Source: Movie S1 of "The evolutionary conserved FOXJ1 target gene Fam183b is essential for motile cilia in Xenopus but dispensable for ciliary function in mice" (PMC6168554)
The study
The authors examine Fam183b (called fam183a in frogs), a gene of unknown function that is a target of the transcription factor FOXJ1. They study its expression, where its protein sits in the cell, and what happens when the gene is knocked down in Xenopus laevis embryos with morpholinos or deleted in mice.

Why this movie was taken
It is the untreated wild-type reference for movies of morpholino-injected tadpoles. It films multiciliated cells of the epidermis of a stage 33 Xenopus laevis specimen, mounted in a small chamber on a slide. Single greyscale panel from high-speed video microscopy; no fluorescent marker or stain is described for this recording. Recorded at 600 frames per second and played at 0.05 times real speed. The file has 592 frames. No clock, label or scale bar is seen in the first and last frames.

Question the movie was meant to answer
What do the cilia of epidermal multiciliated cells look like in an untreated tadpole, and how, if at all, do they move?

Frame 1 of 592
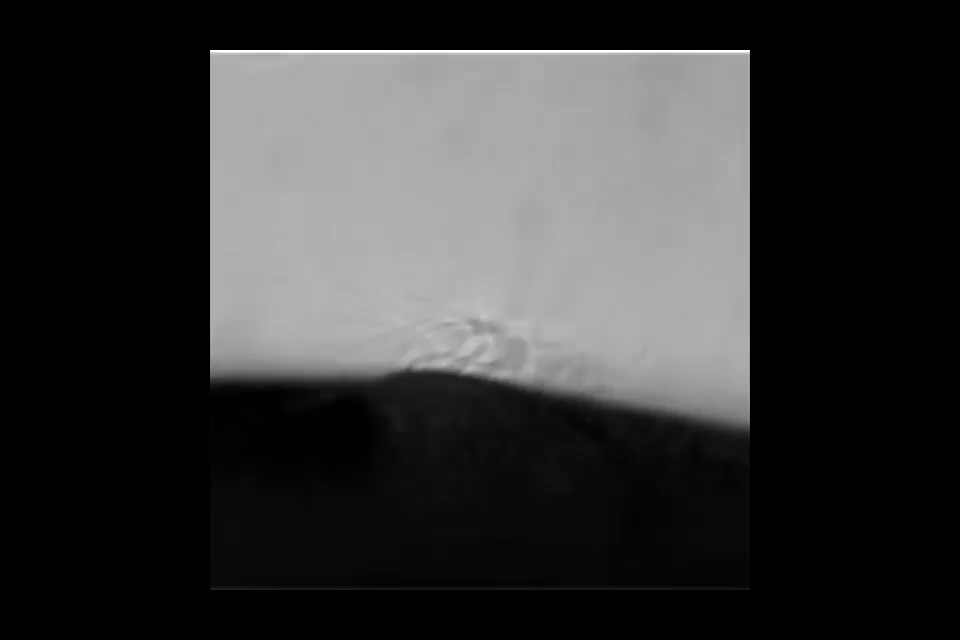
A multiciliated cell of the tadpole's skin, seen in profile, carries a tuft of motile cilia into the surrounding water. The tuft rises from a slightly domed patch of an epidermis that is otherwise smooth in outline, and the body beneath is opaque, probably because of yolk and pigment. No label is involved: the cilia show only because they refract light differently from water.

From other work, each such cell docks on the order of a hundred or more basal bodies under its apical membrane, and each anchors a 9+2 axoneme. Dynein arms use ATP to slide neighbouring microtubule doublets, and structural links turn that sliding into bending. A fast, extended effective stroke and a slower, curled recovery stroke, with basal bodies aligned by planar polarity, drive water along the skin, generally from head to tail. FOXJ1 switches on many genes for this machinery, Fam183b among them, so this untreated cell sets the standard for judging the knockdown.

Here the cilia are plentiful and strongly curved, and they differ in shape within the one tuft: some arch over near the surface while faint ones fan outward. That suggests cilia caught at different phases of a beat, but a single frame cannot prove motion; stationary, bent cilia could look similar.

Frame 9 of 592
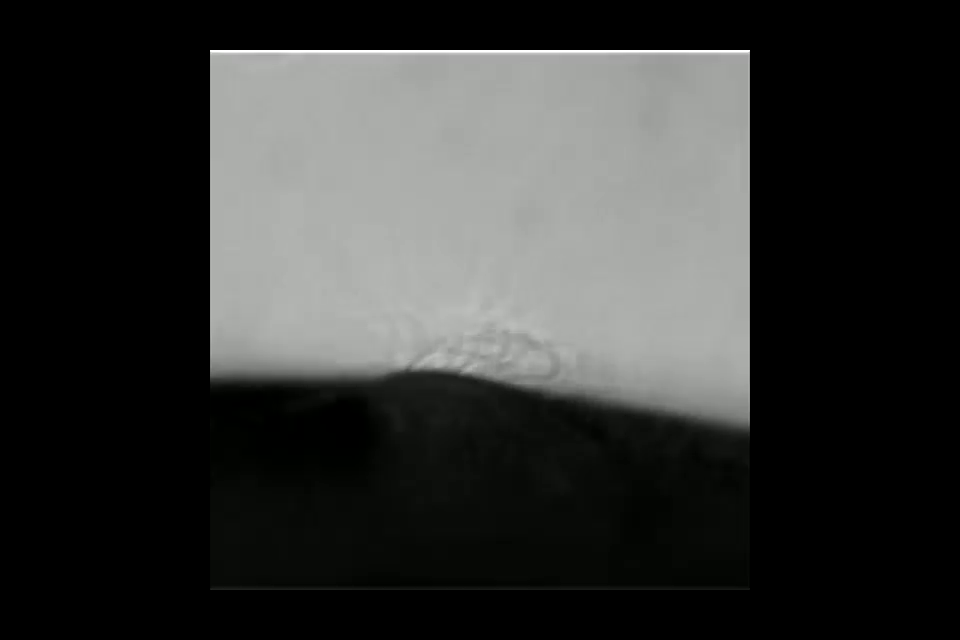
The cilia are actively bending, which settles the doubt left by the first frame: their bases stay anchored on the domed cell while the shafts change shape within milliseconds. The interval lasts about 13 ms at the stated 600 frames per second. During it, a rounded bend in the bundled cilia moves away from the dome along the epidermis and settles lower, ending as a hook whose far end curls back toward the skin. On the opposite side, the straighter, fanned cilia give way to faint, more upright, curved ones.

Drift or water flow would probably not produce this reshaping over fixed bases. Dynein-driven sliding is probably switching along the axonemes, so that the bend travels toward the tips. The low, hooked form suits a recovery stroke, which reduces drag by keeping the cilium near the surface. If so, the effective stroke should run the opposite way, but a full cycle is needed to establish that and the beat rate.

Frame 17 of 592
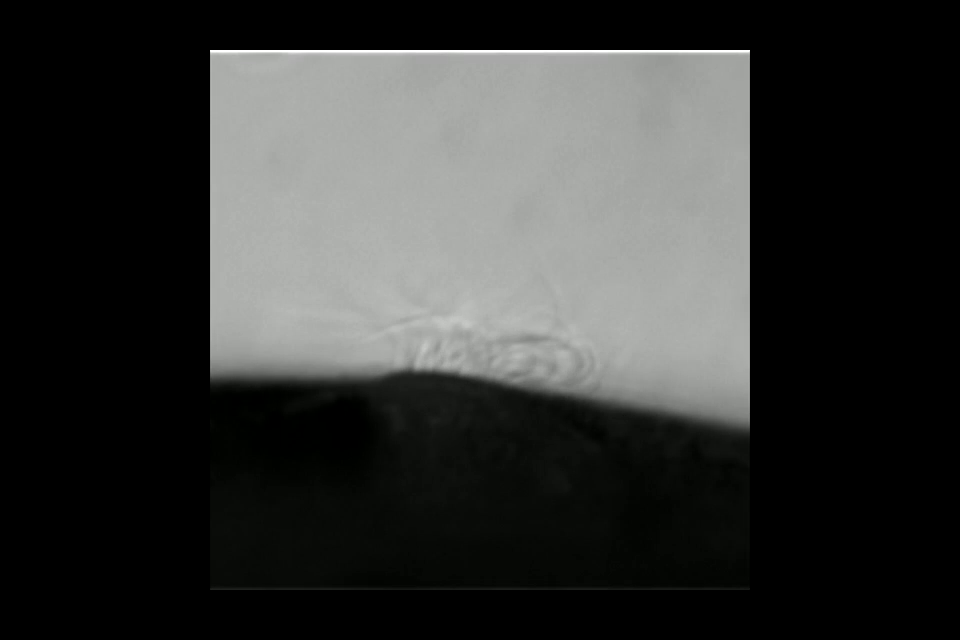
The cilia appear to be continuing the recovery phase, and cilia of the same cell are now clearly at different stages of the beat. Over another 13 ms or so the rounded bend moves farther along the skin away from the dome, while the single hook becomes a stack of nested hooks. Above them, one faint distal shaft shifts the same way with its tip pointing back over the dome, as expected if the bend leads and the tip trails.

On the opposite side, extended distal segments come into view and stay reaching outward, while shafts at that edge of the dome end up more upright. These cilia are probably near the turn from effective to recovery stroke, though overlap prevents tracing each one to its base. The staggered shapes suggest a phase lag between neighbours, perhaps from hydrodynamic coupling. Faint straight shafts above the tuft meanwhile move opposite to the hooks and about three times as fast, which is the first sign of an effective stroke in the predicted direction.

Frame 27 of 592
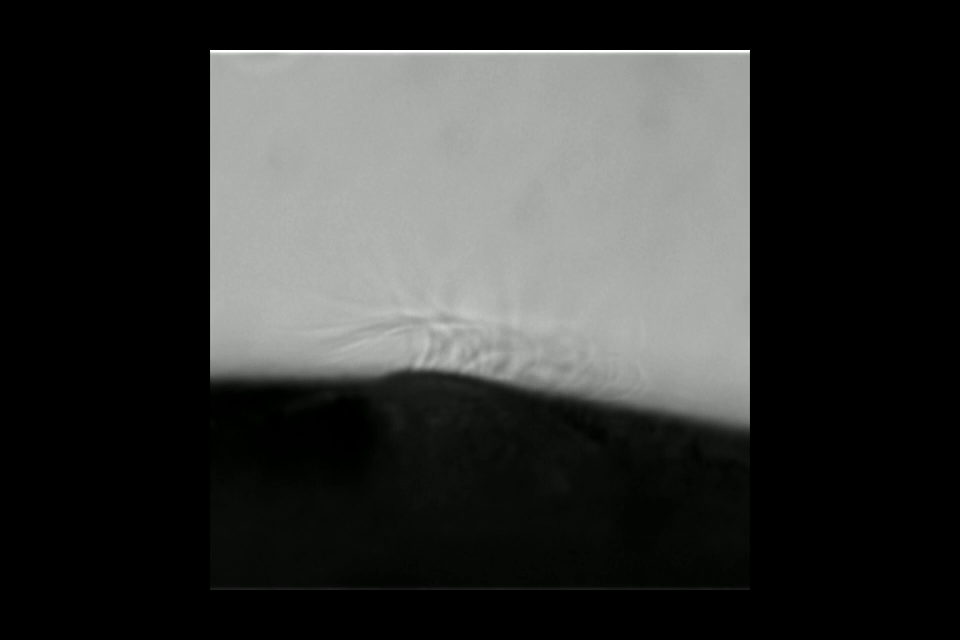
The wave of recovery bends appears to be running out toward the ciliary tips while other cilia of this cell make effective strokes and extend. Over about 17 ms, the nested hooks advance farther from the dome, flatten and lose their closed loops, leaving faint curved ends low along the skin. The faint distal shaft above them also rolls outward into a curl before fading, consistent with a bend travelling to the tip and the axoneme straightening behind it.

Meanwhile, faint, nearly straight shafts fan out above the dome and sweep opposite to the hooks at two to three times their speed, as an effective stroke should. On that side, extended distal segments gather into a bundle and tip toward the skin, while the shafts below bow the other way. These cilia are probably finishing the effective stroke, with dynein activity switching sides near their bases to start the next recovery bend.

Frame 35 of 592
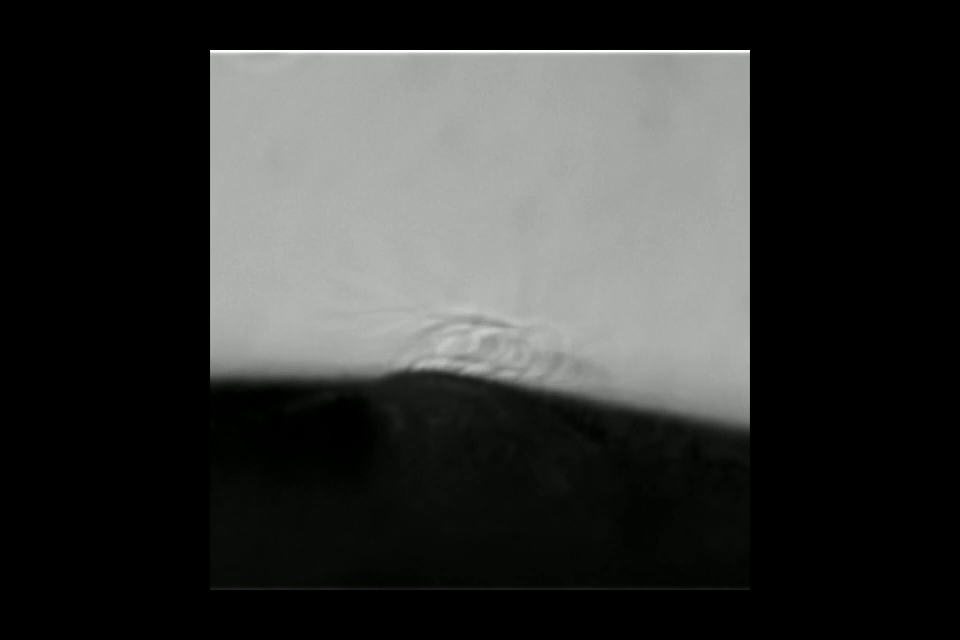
The cilia that had been reaching outward now appear to begin a new recovery stroke, as the previous note predicted. Within about 13 ms, the shafts beneath the extended bundle bow and lean away from it, then settle into low streaks close to the dome. The extended distal segments follow, drawing back until most of that bundle is replaced by a compact arch over the cell. Base first and tip later is the order expected if dynein-driven sliding starts a bend near the basal bodies and sends it outward, though overlap hides individual shafts.

On the far side, the old recovery hooks break up, and faint curled ends briefly lift away from the skin before fading. These cilia are probably unrolling toward their next effective stroke; movement out of focus could also explain the fading. Above the dome, straight shafts keep fanning in the effective-stroke direction while the bundle below folds back, so the two strokes run at once in different cilia of the same cell.

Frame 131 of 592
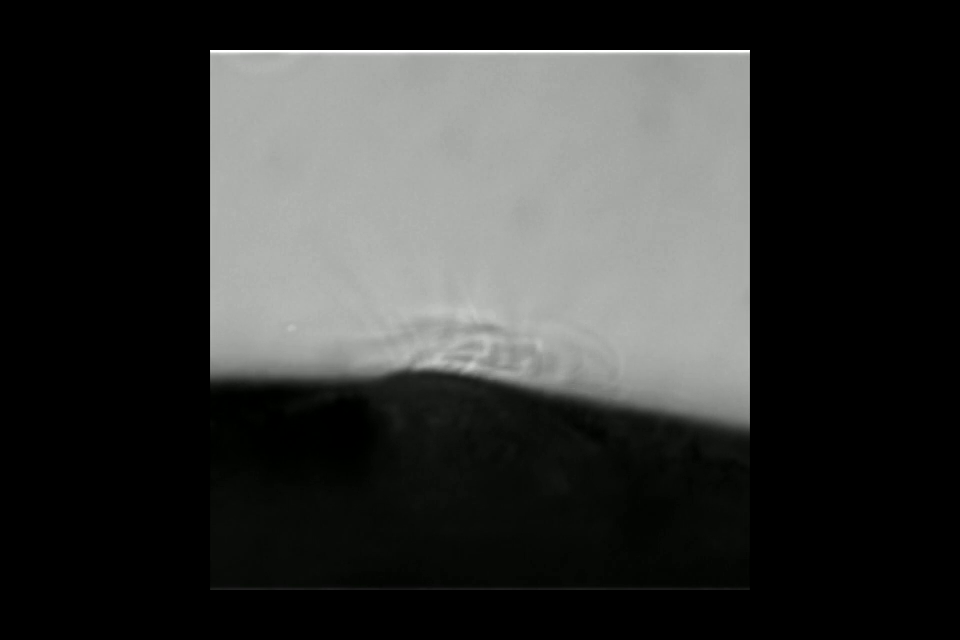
The cilia keep beating and pumping water, with no loss of cilia or rhythm over about 160 ms, or nearly three beats. The tuft returns to a similar form about every 55–58 ms, or roughly 17–18 Hz.

Stroke direction is confirmed by the water: two passing particles travel opposite to the advance of the recovery hooks, and each roughly doubles or triples its speed as it crosses the tuft. The one nearer the cilia lifts as it approaches, then sinks once past and all but stops beside the skin just downstream. Ciliary pumping explains this better than uniform chamber drift, though neighbouring cells may contribute. The rise and fall fit frog-skin work in which each such tuft acts as a vortex, with extended power strokes above and compact recovery strokes below (PMC7616087).

Within a beat, shafts stand upright at the dome's edge, bow in the flow direction and extend as a bundle, then fold back into a low arch. Because viscosity stops flow almost at once without force, net transport requires this asymmetry and basal bodies with largely shared orientation. The downstream side is probably tailward, but the body axis is not visible.

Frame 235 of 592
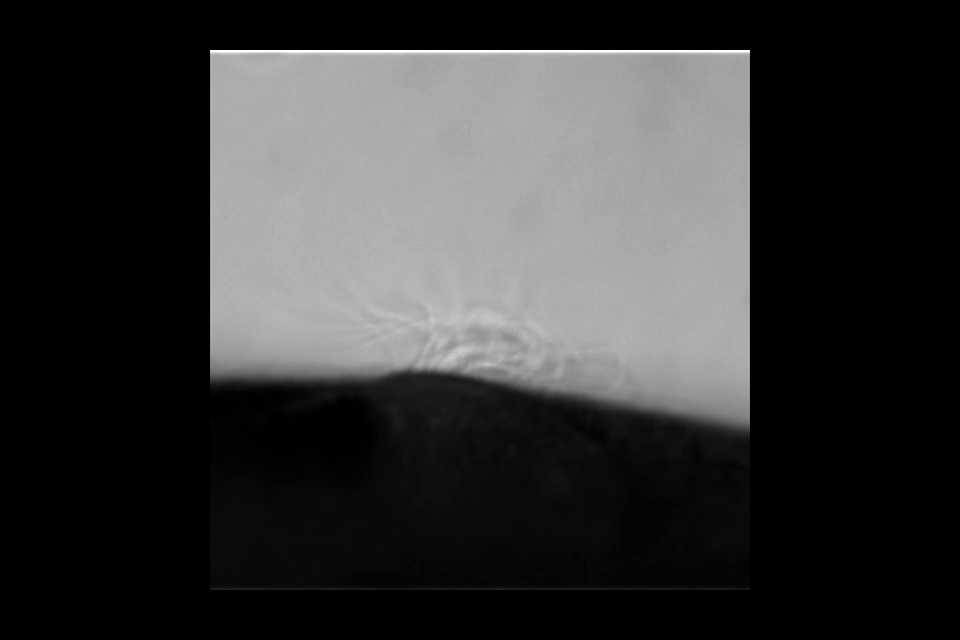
The multiciliated cell keeps up the same coordinated beat, with no sign of fatigue, lost cilia or a change in bend pattern after roughly another 173 ms (about three beats). The pattern returns every 57 ms or so, as before, so ATP supply and dynein switching are evidently holding the rhythm steady.

Late in this stretch the effective stroke can be followed. A nearly straight shaft, or a few moving together, rises from the middle of the tuft leaning upstream, passes upright and leans well downstream within about 10 ms. Shafts moving this way go faster the farther they are from the skin, as a stiff rod swinging about its base would. Recovery bends roll the other way close to the skin as nested hooks and travel several times more slowly than the sweeping shafts' outer parts. Reaching far out on the push and staying low on the return is the asymmetry that moves water.

The cycles are not identical: this one ends with splayed, crossing tips at the downstream edge rather than a smooth arch. Neighbouring cilia are therefore probably loosely coupled through the water, not locked in phase. That variation belongs to the normal baseline for judging knockdown tadpoles.

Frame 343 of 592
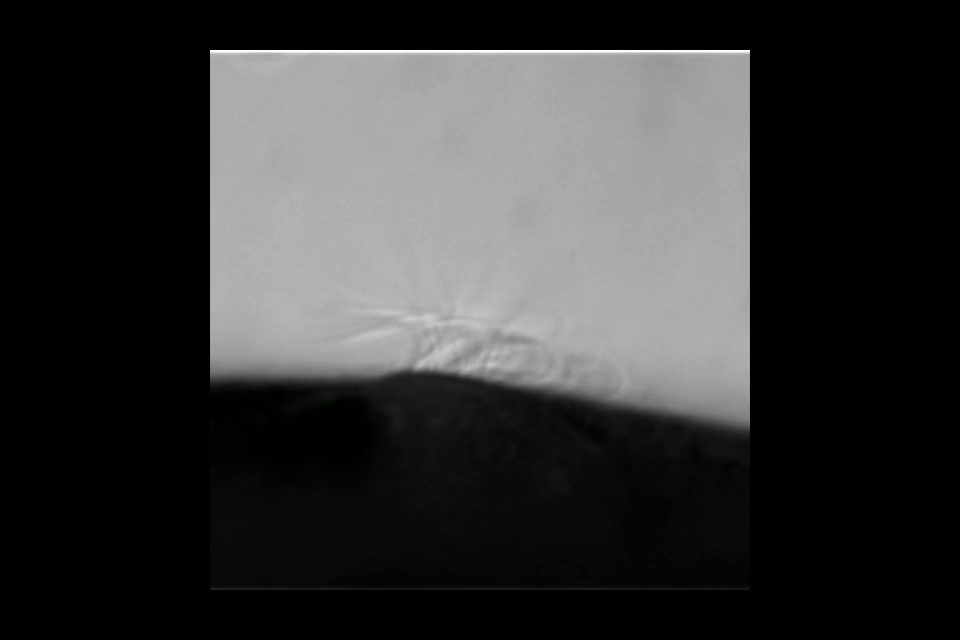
The multiciliated cell is holding a steady beat after another 180 ms, with its tuft still full and rooted in the same dome, so dynein-driven bending remains well regulated in this untreated cell. Similar forms still return after about 57 ms, or 17–18 Hz, so the cilia have neither sped up nor slowed.

Two more particles show that the pumping continues. Both travel downstream, opposite to the recovery bends, and both reach a first peak of speed over the tuft, at roughly twice their speed on approach. The lower one then slows to about a third of its peak. The higher one passes clearly beyond the cilia's visible reach, so viscosity carries the push outward; its speed stays uneven and rises again downstream, so neighbouring cells may also act on it.

As before, shafts above the tuft sweep downstream two to three times faster than the recovery bends move back near the skin. Cilia at the downstream edge stay extended while the shafts beneath them bow and lean back, then the bundle draws in as a compact arch and builds up again over about 20 ms. Midway through recovery, curved shafts stand in a regular stack across the cell, probably a phase gradient among neighbours.

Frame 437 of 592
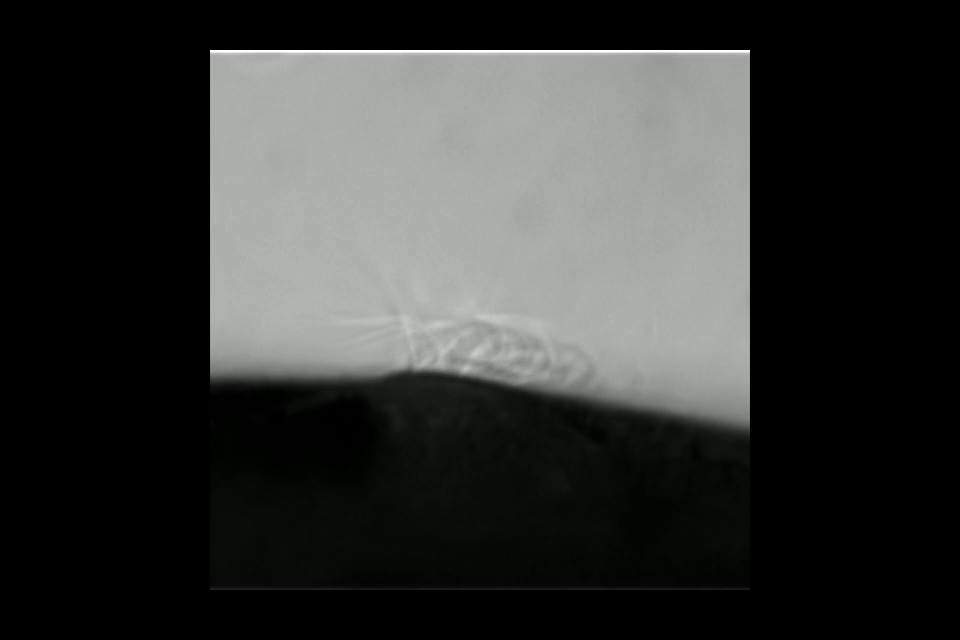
The multiciliated cell keeps the same beat after another 157 ms, with no visible loss of cilia, coordination or vigour. Similar forms return after about 58 ms, so the axonemes' dynein switching remains steady.

This cycle links the earlier pieces of the recovery stroke. Cilia extended at the downstream edge draw back into a compact arch; rounded bends then appear over the middle of the cell and roll upstream as nested hooks. This takes roughly 35 ms, a little over half the cycle, supporting a gradual recovery, although overlap means the same cilia may not be visible throughout.

Meanwhile, other cilia are already extended at the downstream edge, where one straight shaft stands nearly upright and crosses them while the hooks are still advancing. The tuft therefore spreads its cilia across the cycle. This probably smooths the pumping, because some cilia can push while others recover, and it may keep neighbours from obstructing one another.

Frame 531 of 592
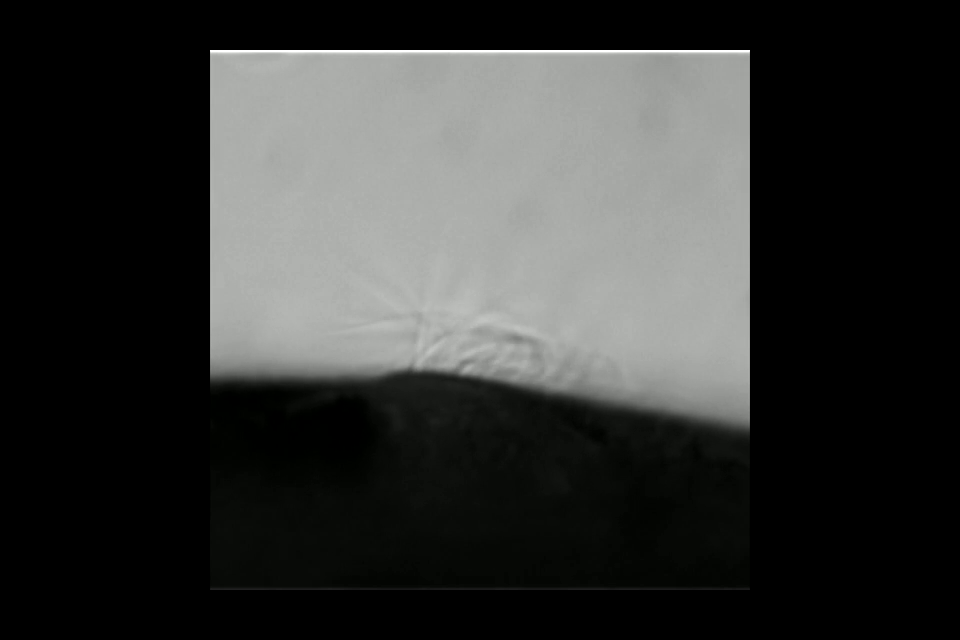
The multiciliated cell ends another 157 ms with the same full tuft and beat. Similar forms recur after about 58 ms, so nothing suggests that dynein-driven bending is slowing or losing coordination.

This cycle shows recovery and effective strokes side by side. As the low recovery hooks at the upstream end flatten and break up, a tall, curved shaft lifts off the skin there. Within about 7 ms its upper part has tilted back over the tuft and only a faint arc remains. This could be a cilium unrolling from recovery, or one whose tip still trails behind a recovery bend; a cilium moving through focus could look similar. At the same time, faint straight shafts fan above the cell and sweep downstream through upright, several at successive angles, so more than one cilium is in its effective stroke.

Meanwhile the extended downstream bundle is drawing in over the cell. Different parts of the tuft therefore push and recover together, supporting the phase spread noted earlier.

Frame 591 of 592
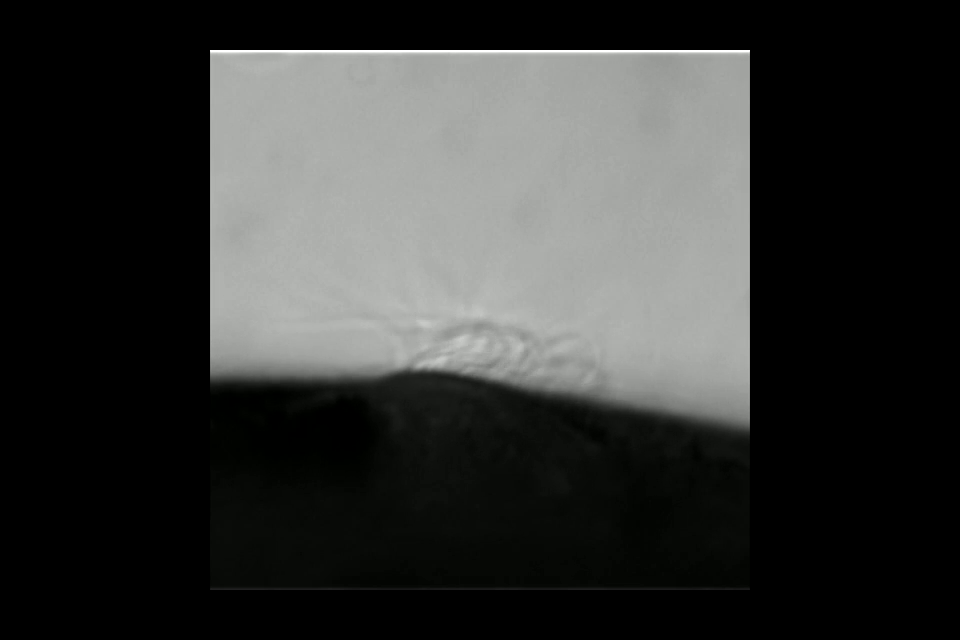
The multiciliated cell keeps pumping to the end of the recording, and a well-focused particle shows the local flow clearly. It speeds up as it nears the cilia, moves fastest while crossing above them, then slows to roughly a third of that speed downstream. A fainter particle ahead of it also speeds up on reaching the tuft. Uniform chamber drift would not do this. The brighter one passes at about the level where the straightest, fully extended shafts end, so the push extends at least to the tips.

The particle never visibly reverses, although recovery bends roll upstream during its passage. Low recovery strokes and staggered phases probably keep the net flow forward. Earlier particles also sped up over the tuft but at other points of the beat, so position over this cell, more than stroke timing, probably sets the peak. It blurs out of focus as it slows, so its depth is uncertain.

The pattern still returns after about 58 ms. The untreated baseline is therefore a dense tuft with a sustained, asymmetric, loosely coordinated beat that moves water one way.

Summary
A single epidermal multiciliated cell, seen in profile, kept a dense tuft of motile cilia beating throughout about 1 s of real time (nearly every frame is distinct, so each is taken as 1/600 s). Cilia stayed rooted in its domed surface. In the first 60 ms, rounded recovery bends rolled upstream along the skin as nested hooks, flattening by frame 27 while other cilia extended downstream. The extended bundle then folded back into a low arch, and similar forms returned every 55–58 ms (17–18 Hz) from start to end. Above the tuft, faint straight shafts swept downstream two to three times faster than the recovery bends moved back, and faster farther from the skin, like stiff rods swinging about their bases.

Water particles moved opposite to the hooks' advance and sped up as they reached or crossed the tuft, so the cell pumps one way. From other work, ATP-powered dynein slides axonemal doublets, and basal bodies aligned by planar polarity give the strokes a shared direction, toward the tail in frog skin (PMC4741028). Staggered phases among the cilia probably smooth the flow.

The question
The untreated cell's cilia are numerous, long and flexible, and they beat continuously with a fast, extended effective stroke and a slower, curled recovery stroke, loosely coordinated across the tuft. Frames 1 and 131 show the arched tuft; frames 9–35 show recovery bends advancing and the extended bundle folding back; frames 222–228 show a straight shaft sweeping downstream; frames 437 and 591 show extended and hooked cilia together late in the recording. Particles passing in frames 64–131, 255–310 and 545–592 support directional pumping.

The movie answers the question clearly for presence, vigour, beat form and, if the stated frame rate is right, frequency, which lies just below the 20–30 Hz reported for Xenopus laevis skin (PMC7616087). It answers only partly for the full path of any one cilium, because of overlap. One cell cannot show normal variation, and Fam183b's role needs the knockdown movies; in the one compared here (Movie S2), a tuft of similar fullness stands almost still.

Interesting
1. Cilia of this one cell occupy different beat phases: recovery hooks and extended cilia coexist (frames 437 and 591), and shafts sweep downstream above the tuft at nearly every moment. Other work also finds the cilia of one frog-skin cell out of phase (PMC7616087). This could be a short metachronal wave arising from hydrodynamic coupling. I am confident of the spread, less so of an ordered wave, because travelling bends also create phase differences along the tuft. Sparse ciliary labelling would allow phase mapping, and raising viscosity would test the coupling.

2. The beat period stays near 34 frames throughout, yet the tuft's shape only partly repeats from one cycle to the next and repeats less after two. Coupling may be loose, letting phases slip between neighbours; overlap or cilia moving through focus could look similar. I am moderately sure. Longer recordings could measure cycle-to-cycle variation, which may be a sensitive readout for knockdown.

3. A particle passing clearly beyond the cilia's visible reach (around frame 282) still sped up over the tuft, and lower ones sped up more and then slowed downstream. One cell may therefore drive a local flow reaching beyond its cilia. I am moderately sure, as depth is uncertain, few particles passed, and the high one sped up again downstream, perhaps because of other cells. Bead tracking around isolated multiciliated cells, with cilia arrested as a control, would test it.

